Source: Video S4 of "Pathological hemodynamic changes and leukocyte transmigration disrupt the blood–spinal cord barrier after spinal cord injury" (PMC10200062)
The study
The authors bruise the exposed spinal cord of anaesthetised adult male mice at T12 with a weight-drop impactor, image the dorsal surface in the living animal, and study what happens to the barrier between blood and cord tissue, with normal or lowered body temperature.

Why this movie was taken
It belongs to the part that follows white blood cells in the dorsal vessels (the dorsal spinal vein and its venules) soon after injury. PE-conjugated GR-1 (Ly6G/C) antibody, injected intravenously, labels neutrophils and monocytes; 150 kDa FITC-dextran was injected to label plasma. The frames are a single green-toned view, and which label gives which signal is not stated. Time-lapse movies in this study were taken with a CCD camera. The printed clock runs from 0 to about 10.1 s over 40 frames, about 0.26 s apart. Scale bar 250 µm. Exact time after injury and body temperature are not given.

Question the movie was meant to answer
How do labelled leukocytes behave in and around the dorsal vessels after injury, and does this differ between vessels?

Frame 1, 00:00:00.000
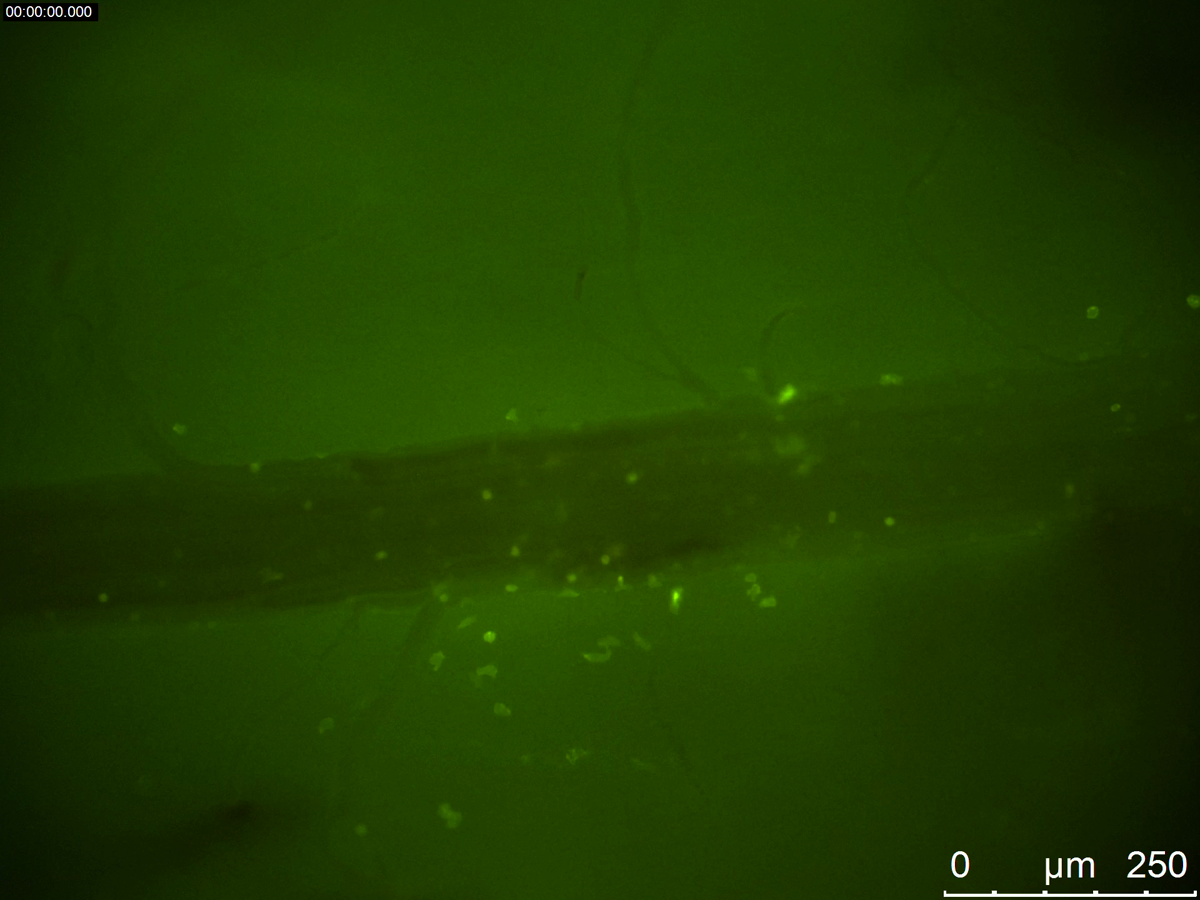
The dorsal spinal vein, about 140 µm wide, drains the back of the cord, collecting blood from small venules that join it along both sides. Its endothelium is part of the blood–spinal cord barrier. In healthy cord, few leukocytes stick to this wall. In injured tissue generally, activated endothelium displays selectins and then integrin ligands, so neutrophils and monocytes tether, roll, arrest and may crawl out, mostly through venules. The movie tests which of these steps GR-1-labelled cells are taking, and in which vessels.

The vein already holds many compact bright bodies, roughly 10 µm across and so leukocyte-sized, scattered over its width and concentrated near one margin. They look round rather than streaked, which suggests slow or attached cells, though one frame cannot separate rolling from firm adhesion. Beyond that margin lie larger, irregular or elongated cells, which could be emigrated leukocytes, but also resident meningeal phagocytes that took up label or autofluoresce.

The vein and venules are darker than the surrounding cord, whereas in the same study's dextran movies the plasma makes the vein shine. Little dextran signal therefore reaches this view, and the bright bodies most probably report the GR-1 antibody. Haemoglobin absorption probably darkens the blood; the surrounding glow is probably autofluorescence or scattered light, and it cannot establish barrier leakage.

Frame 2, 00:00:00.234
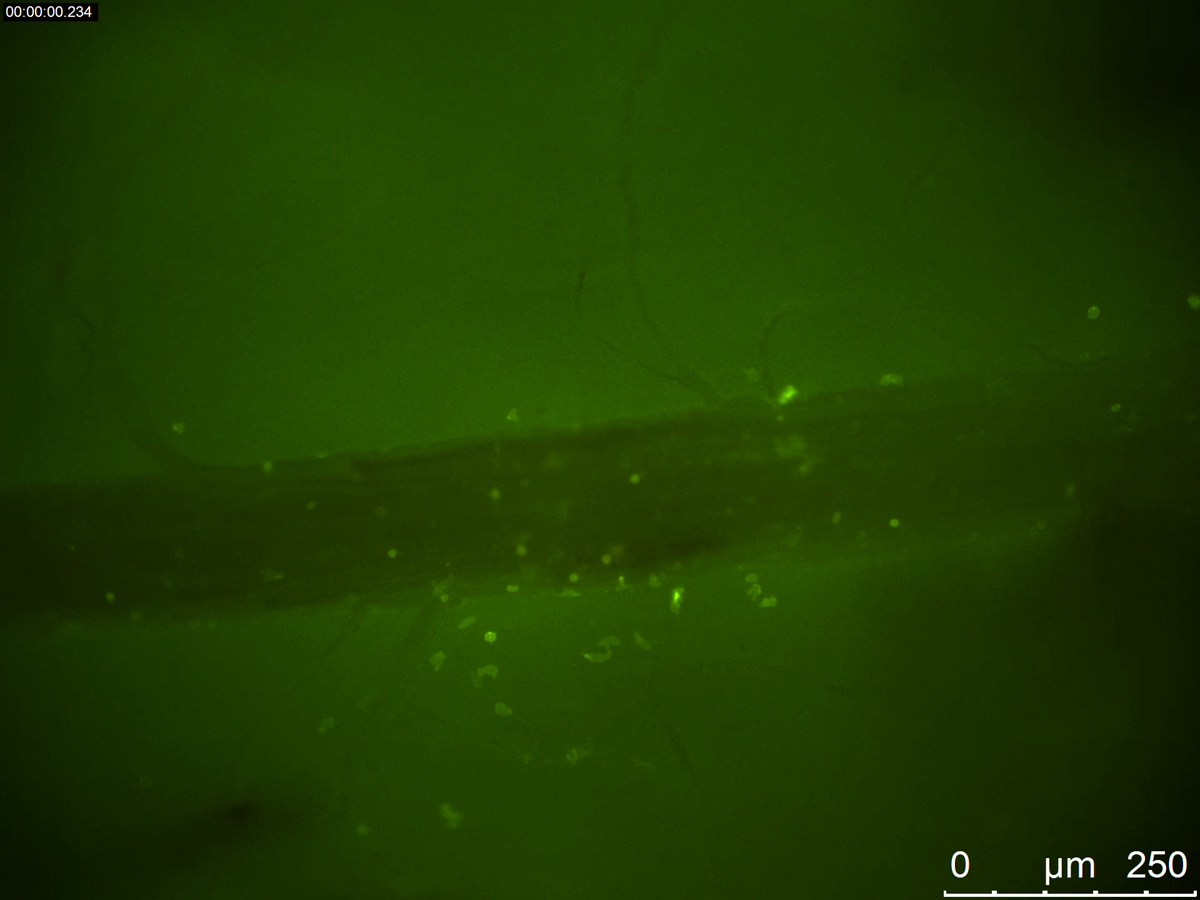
Many of the round cells inside the vein are rolling. Over 0.23 s several move along the vein in the same direction, presumably downstream, by about 2–13 µm (roughly 10–55 µm/s). They stay compact and follow the long axis of the vessel. Free blood cells in a vein this wide would probably travel much faster and blur or leave their neighbourhood between frames, so these speeds fit leukocytes held back by the endothelium. In other inflamed venules, P- and E-selectin bonds form and break under shear to produce such rolling; here that mechanism is inferred.

The unequal speeds suggest that adhesion differs between cells or stretches of wall. Several cells near the margin with the dense cluster barely move, as would arrested cells, but a brief pause is equally possible.

The irregular cells beyond the vein also stay put. Crawling takes minutes, so this interval cannot show whether they are emigrating, and no cell is seen crossing the wall.

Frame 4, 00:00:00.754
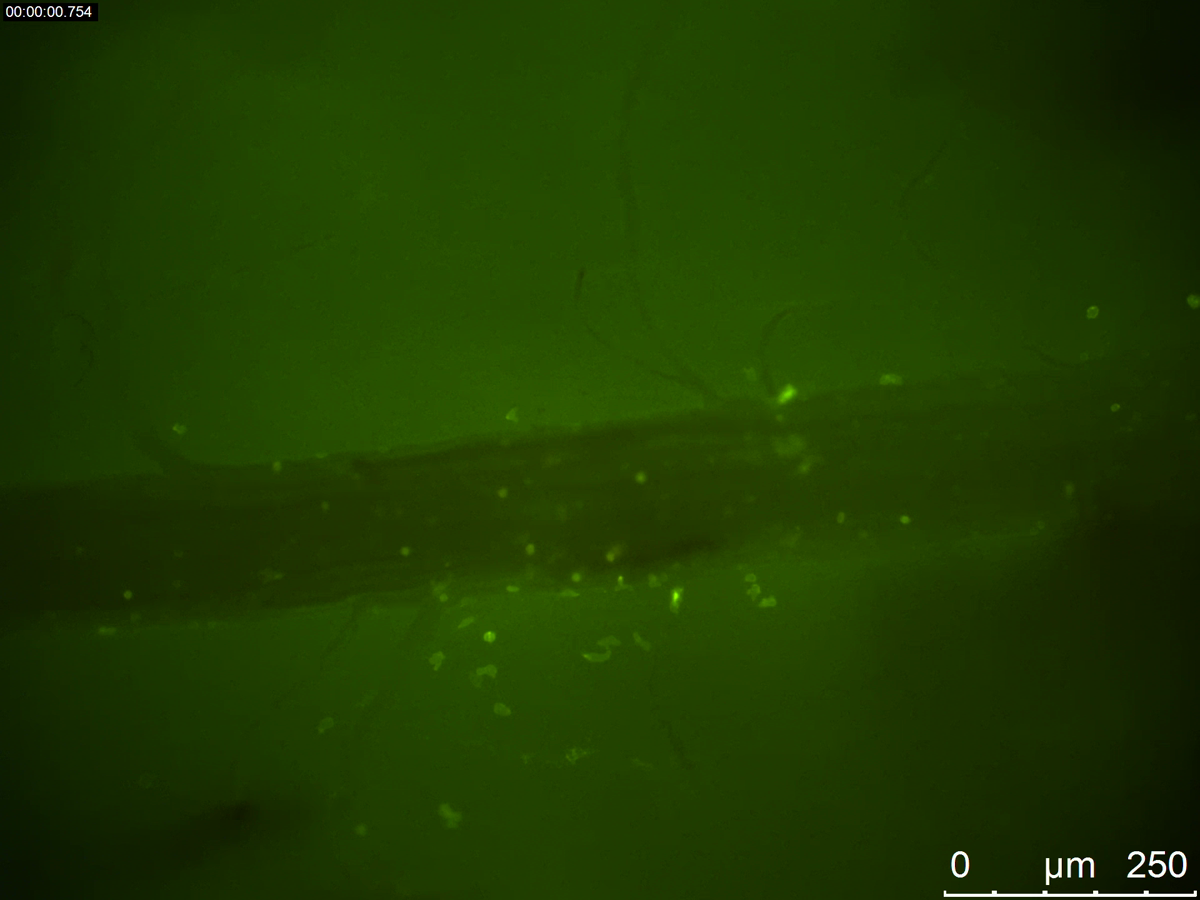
The vein wall keeps slowing leukocytes without stopping most of them. The same round cells continue in one direction along the vein, covering about 5–18 µm in 0.52 s (roughly 10–35 µm/s), while cells outside the vessel hold position, so tissue movement does not explain the travel. Cells seen over the middle of the vein are probably rolling on its dorsal wall, viewed face-on, because free cells in midstream should move much faster.

Speeds differ between neighbours, and some cells take a longer step in one half of the interval than in the other. This fits rolling on adhesive bonds that form and break, though part of the difference is close to measurement error. Several cells in the cluster at the margin scarcely move, extending their pause to about 0.75 s, which favours arrest but is still brief.

No labelled cell is seen moving through the visible venules or crossing the wall, so the rolling detected so far is in the vein.

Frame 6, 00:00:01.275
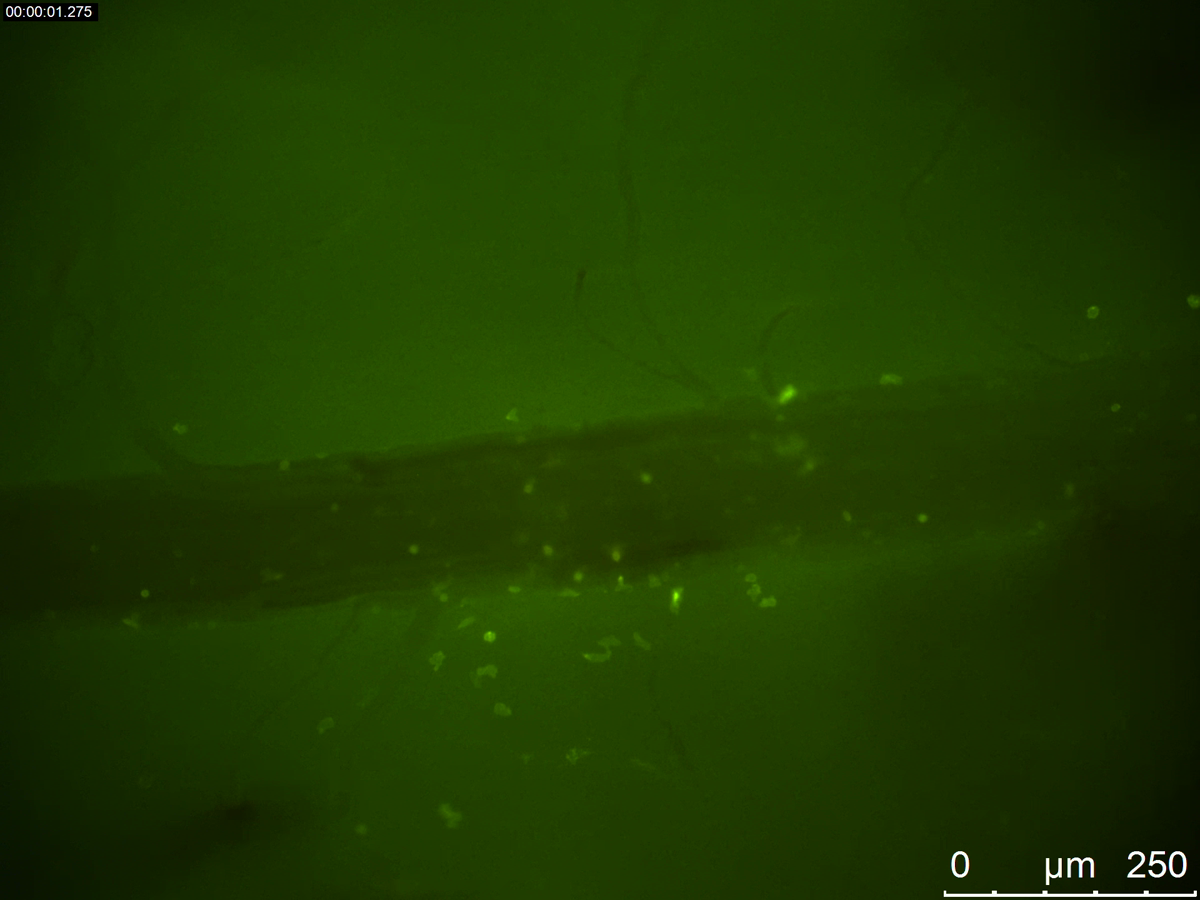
Leukocytes keep rolling along the vein at markedly different speeds, so the endothelium is holding some more strongly than others. Over 0.52 s, one cell near mid-vein advances about 25 µm (roughly 50 µm/s), while a neighbour farther downstream moves only about 5 µm (10 µm/s); several others cover 7–18 µm in the same direction. Most cells tracked now make similar steps in each half of the interval. Speed probably depends on how many selectin bonds each cell forms and on the local shear, but neither is measured here.

A flattened cell at the vein margin also travels about 25 µm, showing that an irregular outline alone does not mark a cell as arrested or emigrated. The marginal cluster is mixed: two of its round cells have crept about 6 and 11 µm since the start, as slow rollers would, while several other bodies have held position to within about 1 µm for more than a second, as adherent cells would. No labelled cell rolls through the venules or crosses the wall.

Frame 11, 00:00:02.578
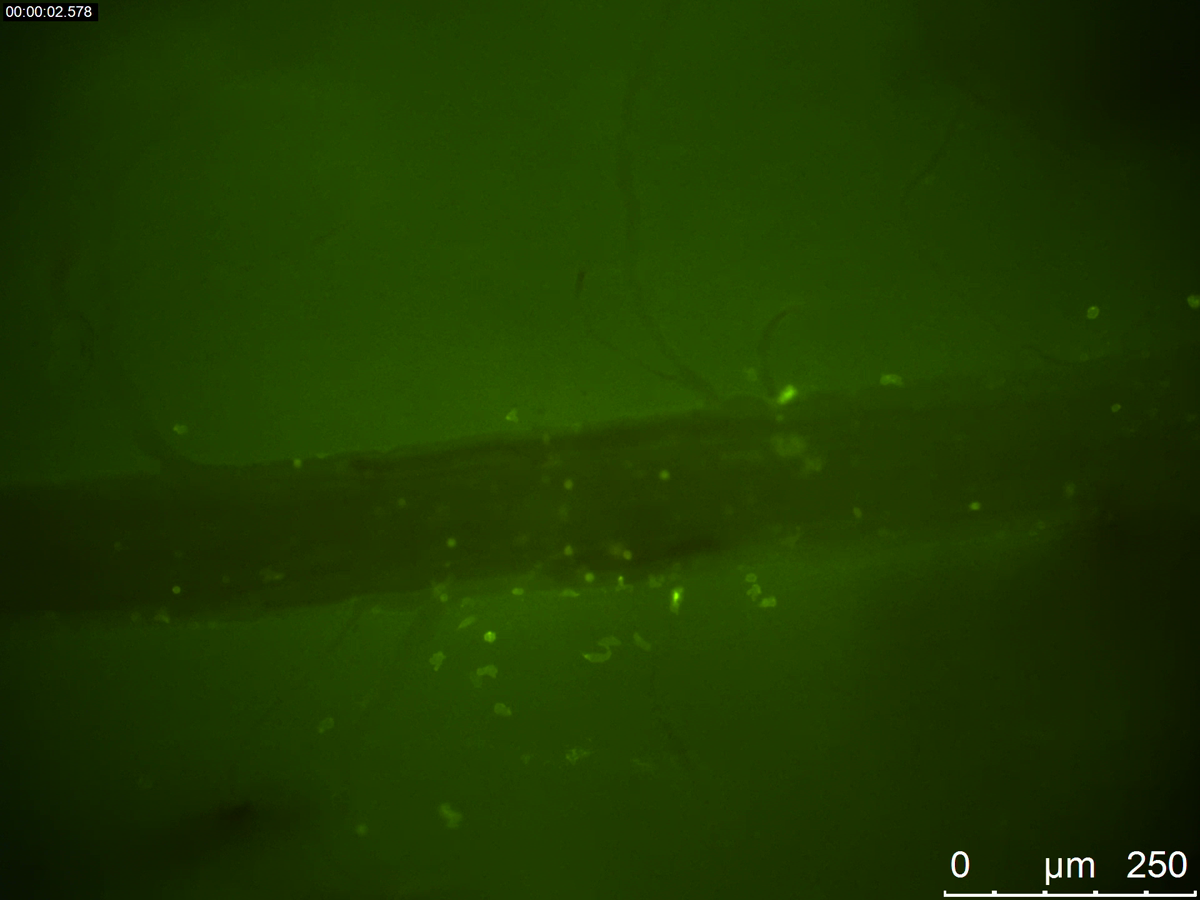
The vein wall is supporting a wide range of rolling speeds, and it can also lose and regain a cell. Over 1.3 s, most rollers over the vein's middle advance about 20-40 µm (roughly 15-30 µm/s), all in one direction. One nearer the opposite margin rolls at about 20 µm/s, then covers about 50 µm in 0.52 s, smeared into a faint streak midway, and slows again: it probably lost its tethers and was recaptured downstream. Several round cells near the crowded margin creep only about 10-20 µm (7-16 µm/s).

A broad, faint streak about 160 µm long appears in the lumen in a single frame near 2.06 s. It is probably a free leukocyte crossing that distance in under 0.26 s, so at 0.6 mm/s or more, which shows how strongly the wall retards the rollers.

Other bodies hold position, including compact ones along that margin and an elongated one within the vein's outline upstream. They are the better candidates for firm adhesion, which in other inflamed venules follows when chemokines activate leukocyte β2 integrins to bind ICAM-1, though some could lie just outside the wall. No tracked roller clearly stops here.

The irregular cells outside the vein stay put, and I see no rolling in the venules or crossing of the wall.

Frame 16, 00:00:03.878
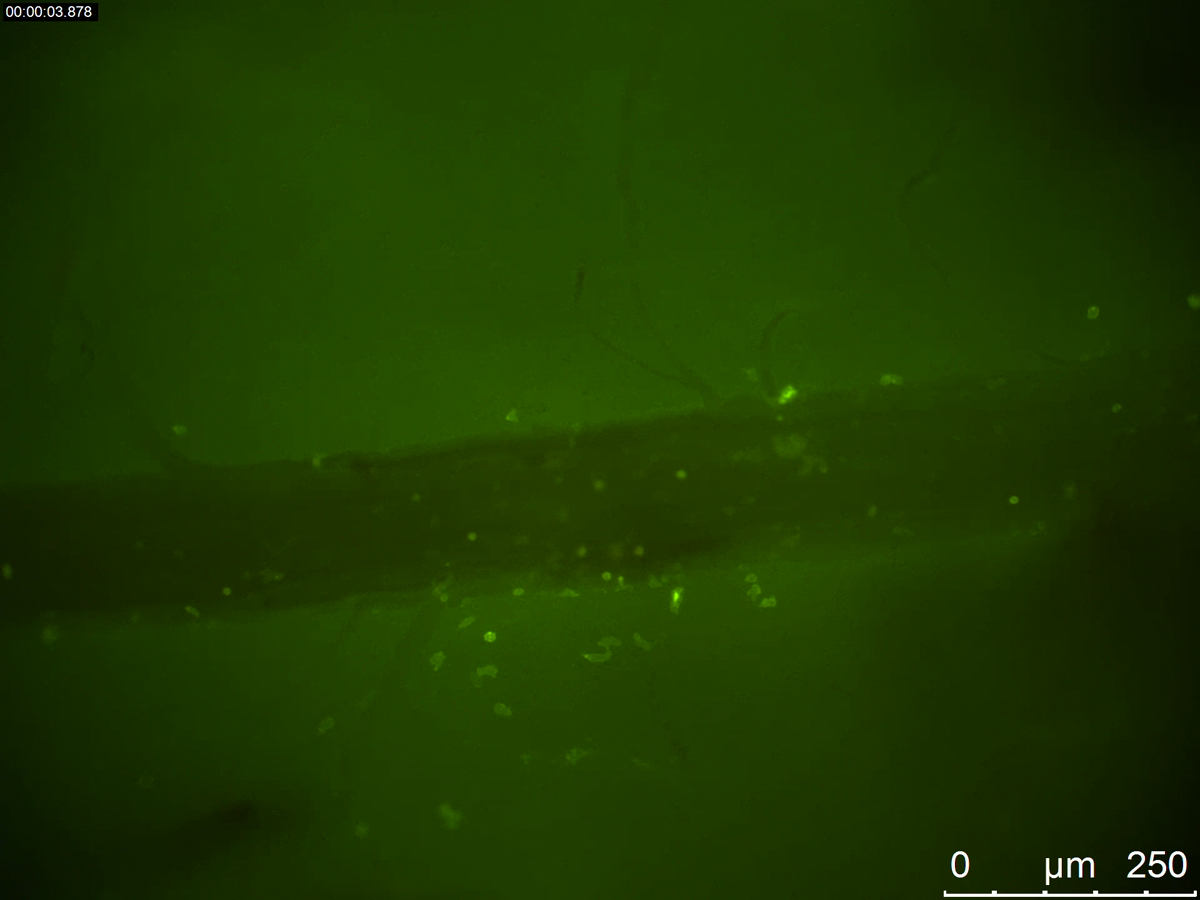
Leukocytes continue to roll along the vein, and the wall's grip appears to change even for a single cell. Over 1.3 s, an upstream cell near the crowded margin advances about 50 µm, starting near 20-25 µm/s, speeding up to roughly 50-60 µm/s, then slowing again. A cell farther downstream covers about 20 µm at a much steadier pace. This gives better support for bond-dependent speed changes than the earlier steps did, although local shear could also vary.

Rolling occurs along both margins as well as over mid-vein: a round cell on the opposite margin travels about 20 µm, and a flattened one on the crowded side about 30 µm. New cells arrive from upstream, so blood keeps supplying leukocytes to this stretch. Several marginal bodies still have not moved, consistent with firm adhesion.

No tracked roller clearly arrests. The cells outside the vein hold position, and I see neither rolling in the venules nor crossing of the wall.

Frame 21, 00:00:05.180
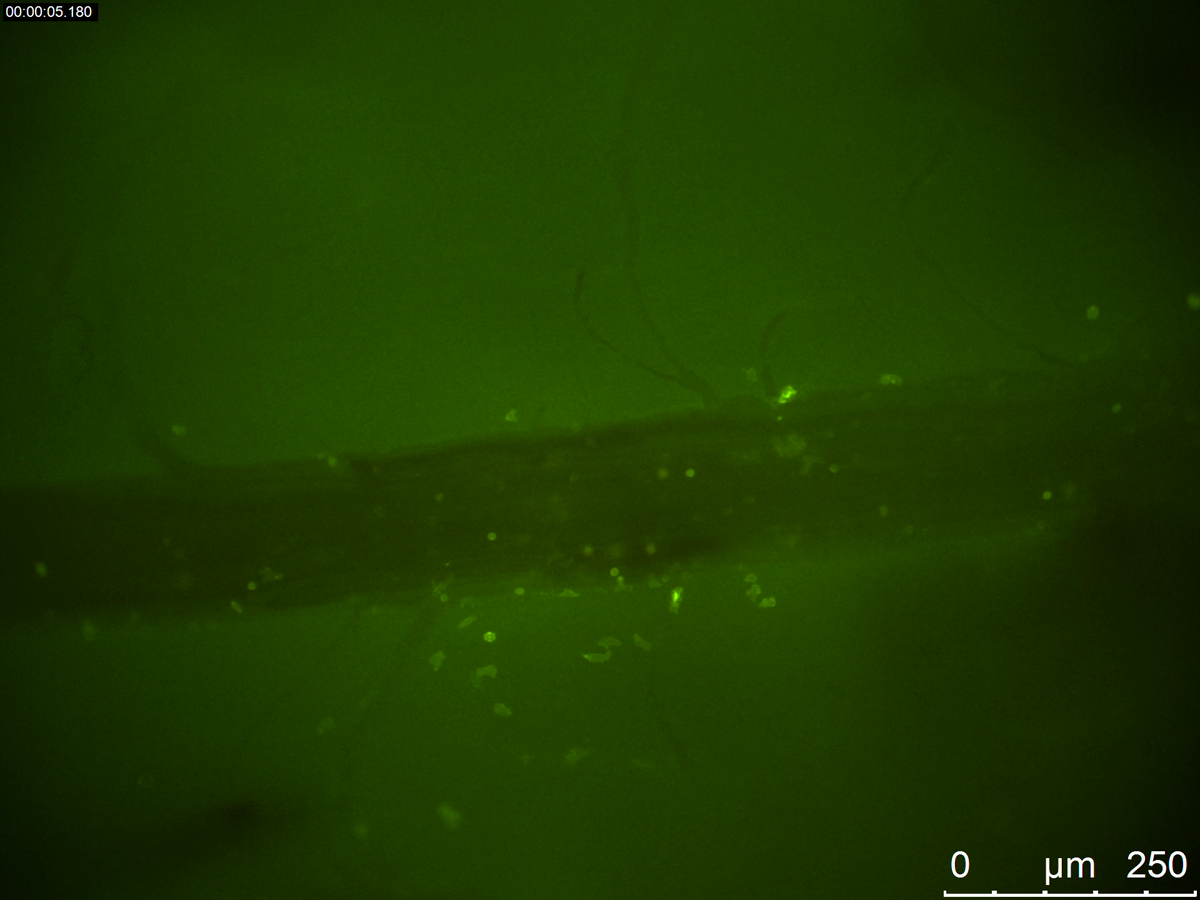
The vein wall still holds neighbouring leukocytes with very different strength. Over mid-vein, one roller advances about 60 µm (near 50 µm/s) and closes on a cell ahead that moves only about 8 µm (6 µm/s). Because the two travel almost the same path, differing adhesion, probably in selectin bonds or their ligands, is a likelier cause than differing shear, though distance from the wall could also matter. Upstream along the crowded margin, cells cover 25-45 µm, while the elongated cell beside them stays fixed, as firm adhesion would predict.

The wall may also be catching a new cell from the stream. A second lumen streak, about 190 µm long, crosses the vein in one frame near 4.66 s, as expected of a free leukocyte moving at 0.7 mm/s or more. One frame later, farther upstream, a different, blurred cell appears where none was visible before, as a smear about 30 µm long. By 5.18 s it is compact and only about 17 µm farther along, so it was probably captured from fast flow.

The venules show no rollers. No roller clearly arrests, and no cell crosses the wall.

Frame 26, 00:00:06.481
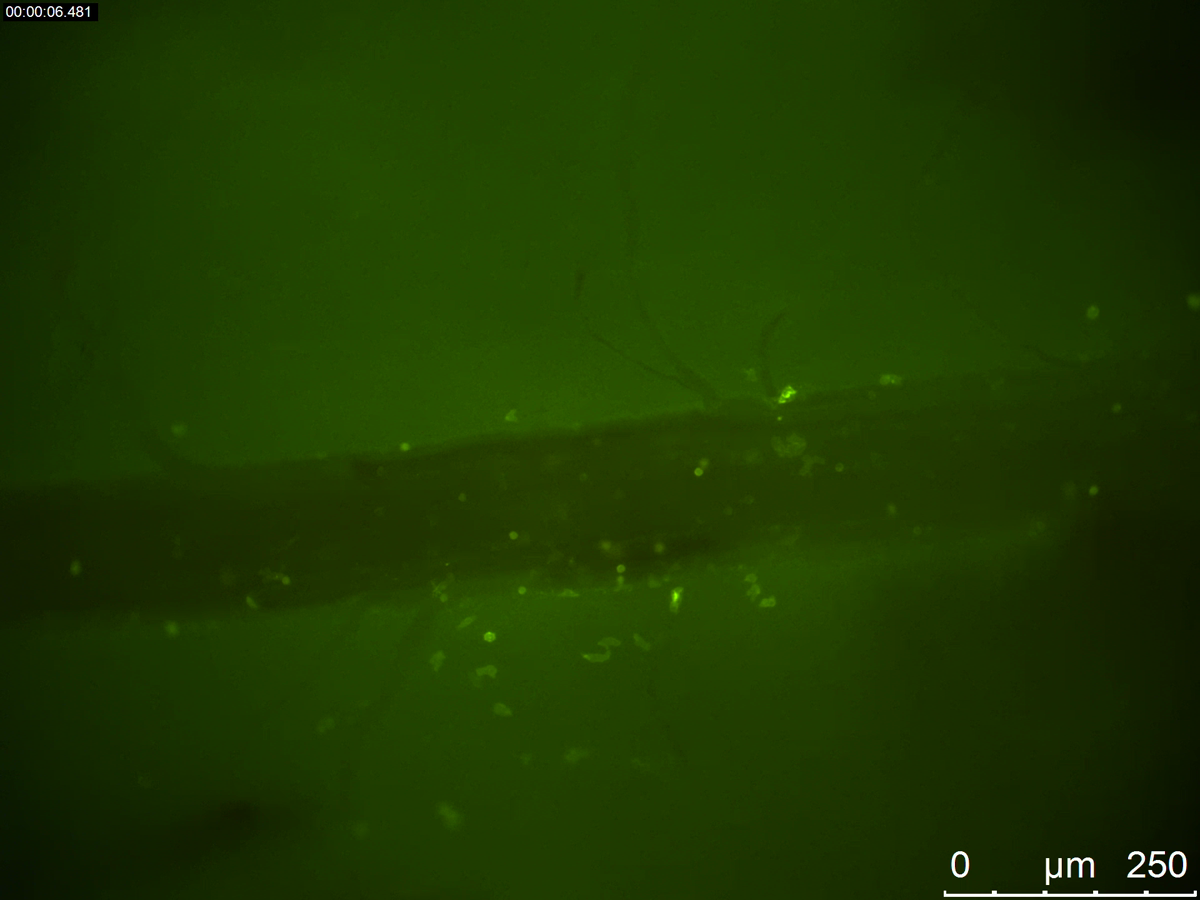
The vein wall lets one leukocyte overtake another, the clearest sign so far that neighbouring cells are held with different strength. The faster mid-vein roller covers about 40 µm in 1.3 s (30 µm/s) and draws past the cell it was approaching, which creeps only about 8 µm. They end almost side by side and neither stops, so local flow alone is unlikely to explain the gap; the slower cell probably has more bonds to the endothelium.

On the opposite margin, what appears to be one cell rolls slowly, jumps about 45 µm within 0.26 s, then slows again. It probably lost its tethers and was recaptured downstream, although a swap of cells during the jump is possible.

The blurred cell that seemed to be caught upstream keeps rolling, about 42 µm in 1.3 s, but its speed falls from roughly 50 µm/s at mid-interval to about 15 µm/s. This fits a newly tethered leukocyte gathering more bonds, though it could also be moving into slower flow. The venules still show no rollers, and no cell crosses the wall.

